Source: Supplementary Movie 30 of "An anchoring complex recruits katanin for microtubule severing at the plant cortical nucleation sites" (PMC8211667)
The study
The authors film fluorescently tagged proteins in living Arabidopsis thaliana cells, in wild type and mutants, to test what the proteins Msd1 and Wdr8 do at cortical microtubules and how they relate to the microtubule-severing enzyme katanin.

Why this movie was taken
It belongs to the part of the study about places where cortical microtubules cross one another. It shows a small area of the cell cortex in a wild-type interphase cell (by the methods, a cotyledon pavement cell). Wdr8-GFP, expressed from its native promoter, is shown in magenta; microtubules, labelled with mCherry-TUB6 (a tubulin), are green. Single panel, time-lapse confocal microscopy, one frame every 2 s. The printed clock runs from -54 s to 56 s; zero is set by the authors to an event in the movie. Any arrowheads or arrows are the authors' marks. Scale bar 2 µm.

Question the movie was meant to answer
Where and when, if at all, is Wdr8-GFP signal seen relative to the microtubules, including where they cross, and what happens to the microtubules there?

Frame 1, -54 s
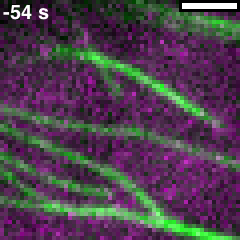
Just beneath the plasma membrane, this pavement cell keeps a flat array of microtubules that helps guide cellulose deposition and so shapes wall growth. Plant cells lack centrosomes. In other studies, most cortical microtubules start from γ-tubulin complexes on the sides of existing ones, as branches or in parallel, and katanin later cuts many daughters free. Katanin also severs at crossovers, where one microtubule passes over another, and this helps align the array. Msd1 and Wdr8 relatives in yeast and animals form a complex linked to microtubule minus ends and their anchoring, so the question is whether Wdr8 also appears at crossovers and what happens to the microtubules there.

At this moment the array is fairly well aligned. Several microtubules run in roughly the same direction, and two converge at a shallow angle into a brighter stretch, probably a bundle. A faint short microtubule diverges from the bright upper one, which could be a branch or a separate polymer meeting it. Another microtubule ends freely between the two that converge; one frame cannot say whether that end is growing or shrinking. Wdr8-GFP is mostly diffuse and grainy, suggesting a largely cytoplasmic pool. A few bright pixels touch microtubules, including near that free end, but need to persist before they count as recruitment.

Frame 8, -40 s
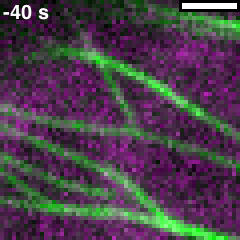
The short microtubule is growing by adding tubulin at its free end, and by -40 s it reaches the edge of the thinner microtubule below. It gains roughly 1.2 µm in 14 s, near 5 µm/min, which is within the usual range for a plant microtubule plus end, so the advancing tip is probably a plus end. Its roughly 40° departure from the bright microtubule is typical of branched nucleation in other studies, but a faint streak on the far side could mean that it crosses there instead. The bright microtubule also lengthens, its end passing out of view.

The new contact is steep, about 60°. In other work shallow encounters tend to zipper into bundles, whereas steep ones end in crossover or catastrophe (PMC4715342); here the tip has only just arrived. The free end between the converging microtubules barely moves, so it may be paused. Wdr8-GFP forms no lasting focus at the contact, and the bright pixels noted earlier did not persist, so they do not count as recruitment.

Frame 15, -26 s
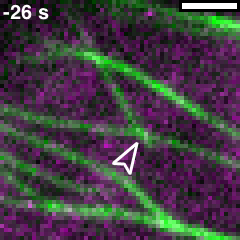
The growing microtubule passes the obstacle and makes a crossover without a measurable pause. Its tip reaches the thinner microtubule's axis at about -36 s and by -26 s projects roughly 0.8 µm beyond it, keeping close to 5 µm/min throughout, so the encounter does not detectably hinder tubulin addition. Tubulin signal rises at the contact from -30 s, as expected where two polymers overlap. The tip bends partway toward the thinner microtubule's direction, so a short zippered stretch remains possible, but its end now lies slightly to the far side, favouring crossing.

The authors' arrowhead marks this site from -34 s, yet Wdr8-GFP shows no sustained focus there. One pixel with both signals at -26 s is still within the flicker. If Wdr8 is recruited here, it comes after the crossover forms. The faint streak beyond the bright microtubule persists, keeping branch origin unproven. The free end noted earlier as paused loses its brighter outer stretch from about -34 s and leaves a fainter one, so one of probably two overlapping polymers is shortening.

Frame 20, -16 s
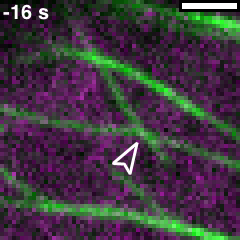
The growing microtubule has now clearly crossed the thinner one. From -26 to -16 s its tip adds roughly 0.8 µm, again near 5 µm/min, so growth simply continues after the encounter. A gap now separates it from the thinner microtubule, which argues against the zippering I left open. Both microtubules remain continuous through the crossover, and Wdr8-GFP still shows no focus there beyond flickering pixels.

Nearby, the array loses polymer abruptly. The free-ended microtubule, which had been shortening, loses about 4 µm between -26 and -24 s and is gone from view by -22 s. A longer neighbour then dims near the bundle by -20 s; by -18 s a free end lies well back along it, and by -16 s that end has left view, an apparent retreat of roughly 55 to 80 µm/min. Plus ends in wild-type cotyledons shrink at about 19 µm/min (PMC5443160), so ordinary catastrophe of one end does not easily explain either loss. Breakage at several points, or lifting off the cortex out of focus, is also possible, and these frames cannot say which. A fainter segment remains attached to the bundle; it may be a second microtubule that had overlapped the lost one, or a fragment.

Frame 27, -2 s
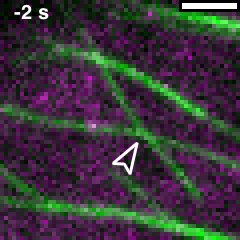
The crossing microtubule is now in sustained growth, having cleared the obstacle: its tip adds about 1.8 µm over 14 s, between 7 and 8 µm/min. This is faster than its approach, so the crossover leaves no lasting penalty on tubulin addition. Both microtubules stay continuous through the crossing, with no sign of severing, and Wdr8-GFP still makes no focus there.

Wdr8 instead gives its first candidate for real recruitment elsewhere: a bright spot on the side of the older, thinner microtubule, about 1.9 µm from the crossover, appears weakly at -4 s and is stronger in the same place at -2 s. In other studies, nucleation complexes dock on microtubule sides and Msd1 and Wdr8 join them straight afterwards (PMC10095862), but no new microtubule emerges here yet, and two frames are little evidence.

The faint streak beyond the bright microtubule lines up with the growing one, making a second crossing somewhat likelier than a branch. The faint segment on the bundle persists.

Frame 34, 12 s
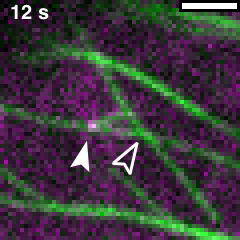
The Wdr8-marked site now becomes the origin of a new microtubule. The spot I held back on stays at one position on the older microtubule through 12 s, flickering but strongest late, so I now count it as real recruitment. By 6 s a faint branch about 0.8 µm long leaves it at roughly 25 to 30°, and by 12 s it extends about 1.4 µm, near 6 µm/min, to meet the crossing microtubule.

Wdr8 remains at the branch's base while the free end grows away, so it probably sits at the minus end, presumably with a γ-tubulin complex, although that complex is not labelled here. Recruitment precedes visible polymer by several seconds, which fits branched nucleation better than an existing microtubule peeling off, and the host stays continuous.

The original crossover remains intact without a Wdr8 focus, and the crossing microtubule keeps growing, at about 5 µm/min. The new contact may become a second crossover.

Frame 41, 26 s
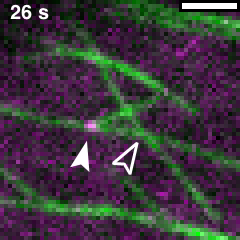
The daughter microtubule keeps growing from its Wdr8-marked origin and makes a second crossover. Its tip goes past the crossing microtubule between about 12 and 16 s without slowing and comes close to the bright upper microtubule by 24 to 26 s, at about 6 µm/min. Wdr8 stays fixed at the base while the far end advances, strengthening the case for a minus-end location, and the branch is still attached, with no sign of katanin release. Neither crossover gathers lasting Wdr8 signal or shows a break.

A second, fainter Wdr8 spot appears from about 20 s and stays in one place, roughly 0.4 µm to the side of the host and farther back along it than the branch. No tubulin signal lies under it, so it may be bound to the cortex rather than to a microtubule.

The bright upper microtubule proves to be at least two overlapping polymers. The longer one depolymerises: its end retreats into view by 18 s, then back along its shorter partner at about 16 µm/min, a typical shrinkage rate, leaving a fainter stretch whose end barely moves. The crossing microtubule nears the lower bundle by about 18 to 20 s, then loses roughly 0.5 µm by 26 s.

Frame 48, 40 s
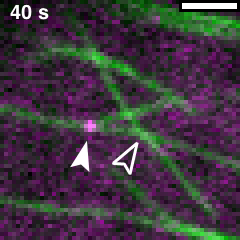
The Wdr8-marked branch stays attached to its host, with Wdr8 fixed at its base throughout, 44 s after the spot appeared. This points to an anchored minus end, and katanin has not visibly released it. The daughter's growth slows sharply: its faint tip wavers near the upper microtubule and reaches it clearly only around 34 to 40 s, without visibly passing, so crossing or bundling remains open. Both established crossovers stay continuous and gather no lasting Wdr8. The fainter Wdr8 spot beside the host also persists in place, still without a microtubule growing from it.

The crossing microtubule, by contrast, switches state. Its free end shrinks by a further 1 µm between 26 and 30 s, bringing the loss since about 20 s to roughly 1.5 µm. It then regrows near 6 µm/min and has recovered about half of that by 40 s, consistent with catastrophe followed by rescue at that end rather than a cut at the crossover. In the lower bundle, one polymer depolymerises at about 25 to 35 µm/min: its end retreats through the bundle, then along the diverging strand and out of view by 38 s, leaving a fainter partner.

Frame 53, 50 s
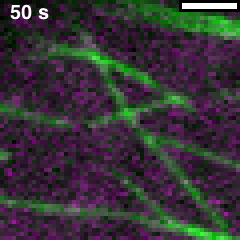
The host microtubule breaks near the original crossover, some 70 to 80 s after that crossing formed. It is continuous at 44 s, but by 46 s a gap opens just beside the crossing. The end on the nucleation-site side then retreats past the branch base by 50 s, at roughly 20 to 30 µm/min, while the segment beyond the crossing persists. An internal gap with one shrinking and one stable side suggests severing, probably by katanin (unlabelled), leaving an exposed plus end that depolymerises and a more stable minus end. The crossing microtubule shows no lasting break and grows on to the lower bundle.

Wdr8 fades after 40 to 42 s and is gone from the branch base by 46 s, before the shrinking host end passes there. The fainter spot beside the host stays visible, so fading of the label or loss of focus does not explain this. The daughter's base stays in place although its host has gone, so it is now free of the host. In other work Msd1 and Wdr8 recruit katanin to nucleation sites to release daughters (PMC10095862), so a separate release cut is plausible but not seen. Wdr8 never accumulated at the crossover that broke; other work likewise finds that katanin reaches crossovers without this complex.

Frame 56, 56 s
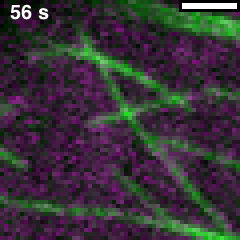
The severed host keeps losing tubulin from its newly exposed end while the piece beyond the cut holds. The branch-side end retreats another 2 µm or so in 6 s, roughly 20 µm/min, and is almost out of view by 56 s, as expected of a plus end without a stabilising cap. The far segment's end stays next to the crossover within the flicker, so it loses tubulin far more slowly, supporting a minus end there and katanin as the likely cutter.

The daughter outlives its host: its base stays put with no clear Wdr8 focus. This says little yet about special protection, because free minus ends in wild-type cotyledons shorten at only about 1.4 µm/min (PMC5443160), or some 0.15 µm in the 6 s since the host cleared the base. The daughter may also be held to the membrane or by the microtubules it crosses. The crossing microtubule remains continuous, and neither crossover recruits Wdr8.

New polymer partly offsets the loss, with one microtubule growing in below the vanished host at about 7 µm/min. The fainter Wdr8 spot beside the host stays where it was as the shrinking end passes it, so it does not depend on that microtubule and is probably held at the cortex.

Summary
Cortical microtubules organise themselves through growth, shrinkage, branched nucleation and severing. A growing microtubule reached an older one at about -40 s, passed its axis near -36 s without a measurable pause, and had clearly crossed it by -16 s. Wdr8-GFP then appeared on the older microtubule, about 1.9 µm from the crossover, at -4 s. A daughter emerged there by 6 s, growing at about 6 µm/min while Wdr8 stayed at its base, probably the minus end. The daughter formed a second crossover between about 12 and 16 s and stalled near the upper microtubule. Nearby microtubules shrank several times faster than others grew, and the crossing microtubule's tip lost about 1.5 µm between 20 and 30 s, then regrew. Wdr8 faded after 40 to 42 s and was gone from the base by 46 s, when the host opened a gap beside the first crossover. The nucleation-site side depolymerised at 20 to 30 µm/min while the far piece persisted, as expected of a new plus end and a stabler minus end after severing, probably by katanin. The daughter remained at 56 s, with its base in place.

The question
Wdr8-GFP formed its one lasting focus on a microtubule at the branched nucleation site, from -4 s to shortly before 46 s, and the daughter grew from it (12 and 40 s frames). A second, fainter spot held still from about 20 s to the end, roughly 0.4 µm to the side of the host, with no polymer. Wdr8 formed no sustained focus at either crossover, neither as the first formed (-26 s) nor before its host was cut (40 to 46 s). The host was cut and one side depolymerised; the crossing microtubule stayed continuous, and the second crossover held to 56 s. For this cell region the localisation answer is clear. It agrees with other work in which katanin needs Msd1 and Wdr8 at nucleation sites but not at crossovers (PMC10095862). The mechanism is only partly answered here: katanin is unlabelled, Wdr8 levels below the grainy background would be missed, and one wild-type event cannot show that severing is independent of Wdr8.

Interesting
The fainter Wdr8 spot stayed put while the neighbouring host depolymerised past it, and nothing grew from it. It may be an idle complex held at the membrane. I am confident that it persisted, less so of what it is. Imaging Wdr8 with a γ-tubulin complex marker over longer periods would test this.

Wdr8 left the branch base within seconds of the host's break, while the fainter spot remained, so label fading does not explain it. The nucleation complex may have been released by a separate katanin cut at the daughter's base, or the timing may be chance; host loss hides which. Confidence is low. Labelled katanin with Wdr8, scored over many branches in wild type and katanin mutants, could separate these.

The older microtubule was cut, some 80 s after the newcomer passed its axis, while the newcomer survived. In other work katanin favours the microtubule lying farther from the membrane, usually the newcomer (PMC10095862), so the layering here may be reversed. I am fairly confident which one broke, but the layering is a guess. Variable-angle TIRF or axial super-resolution imaging could test it.

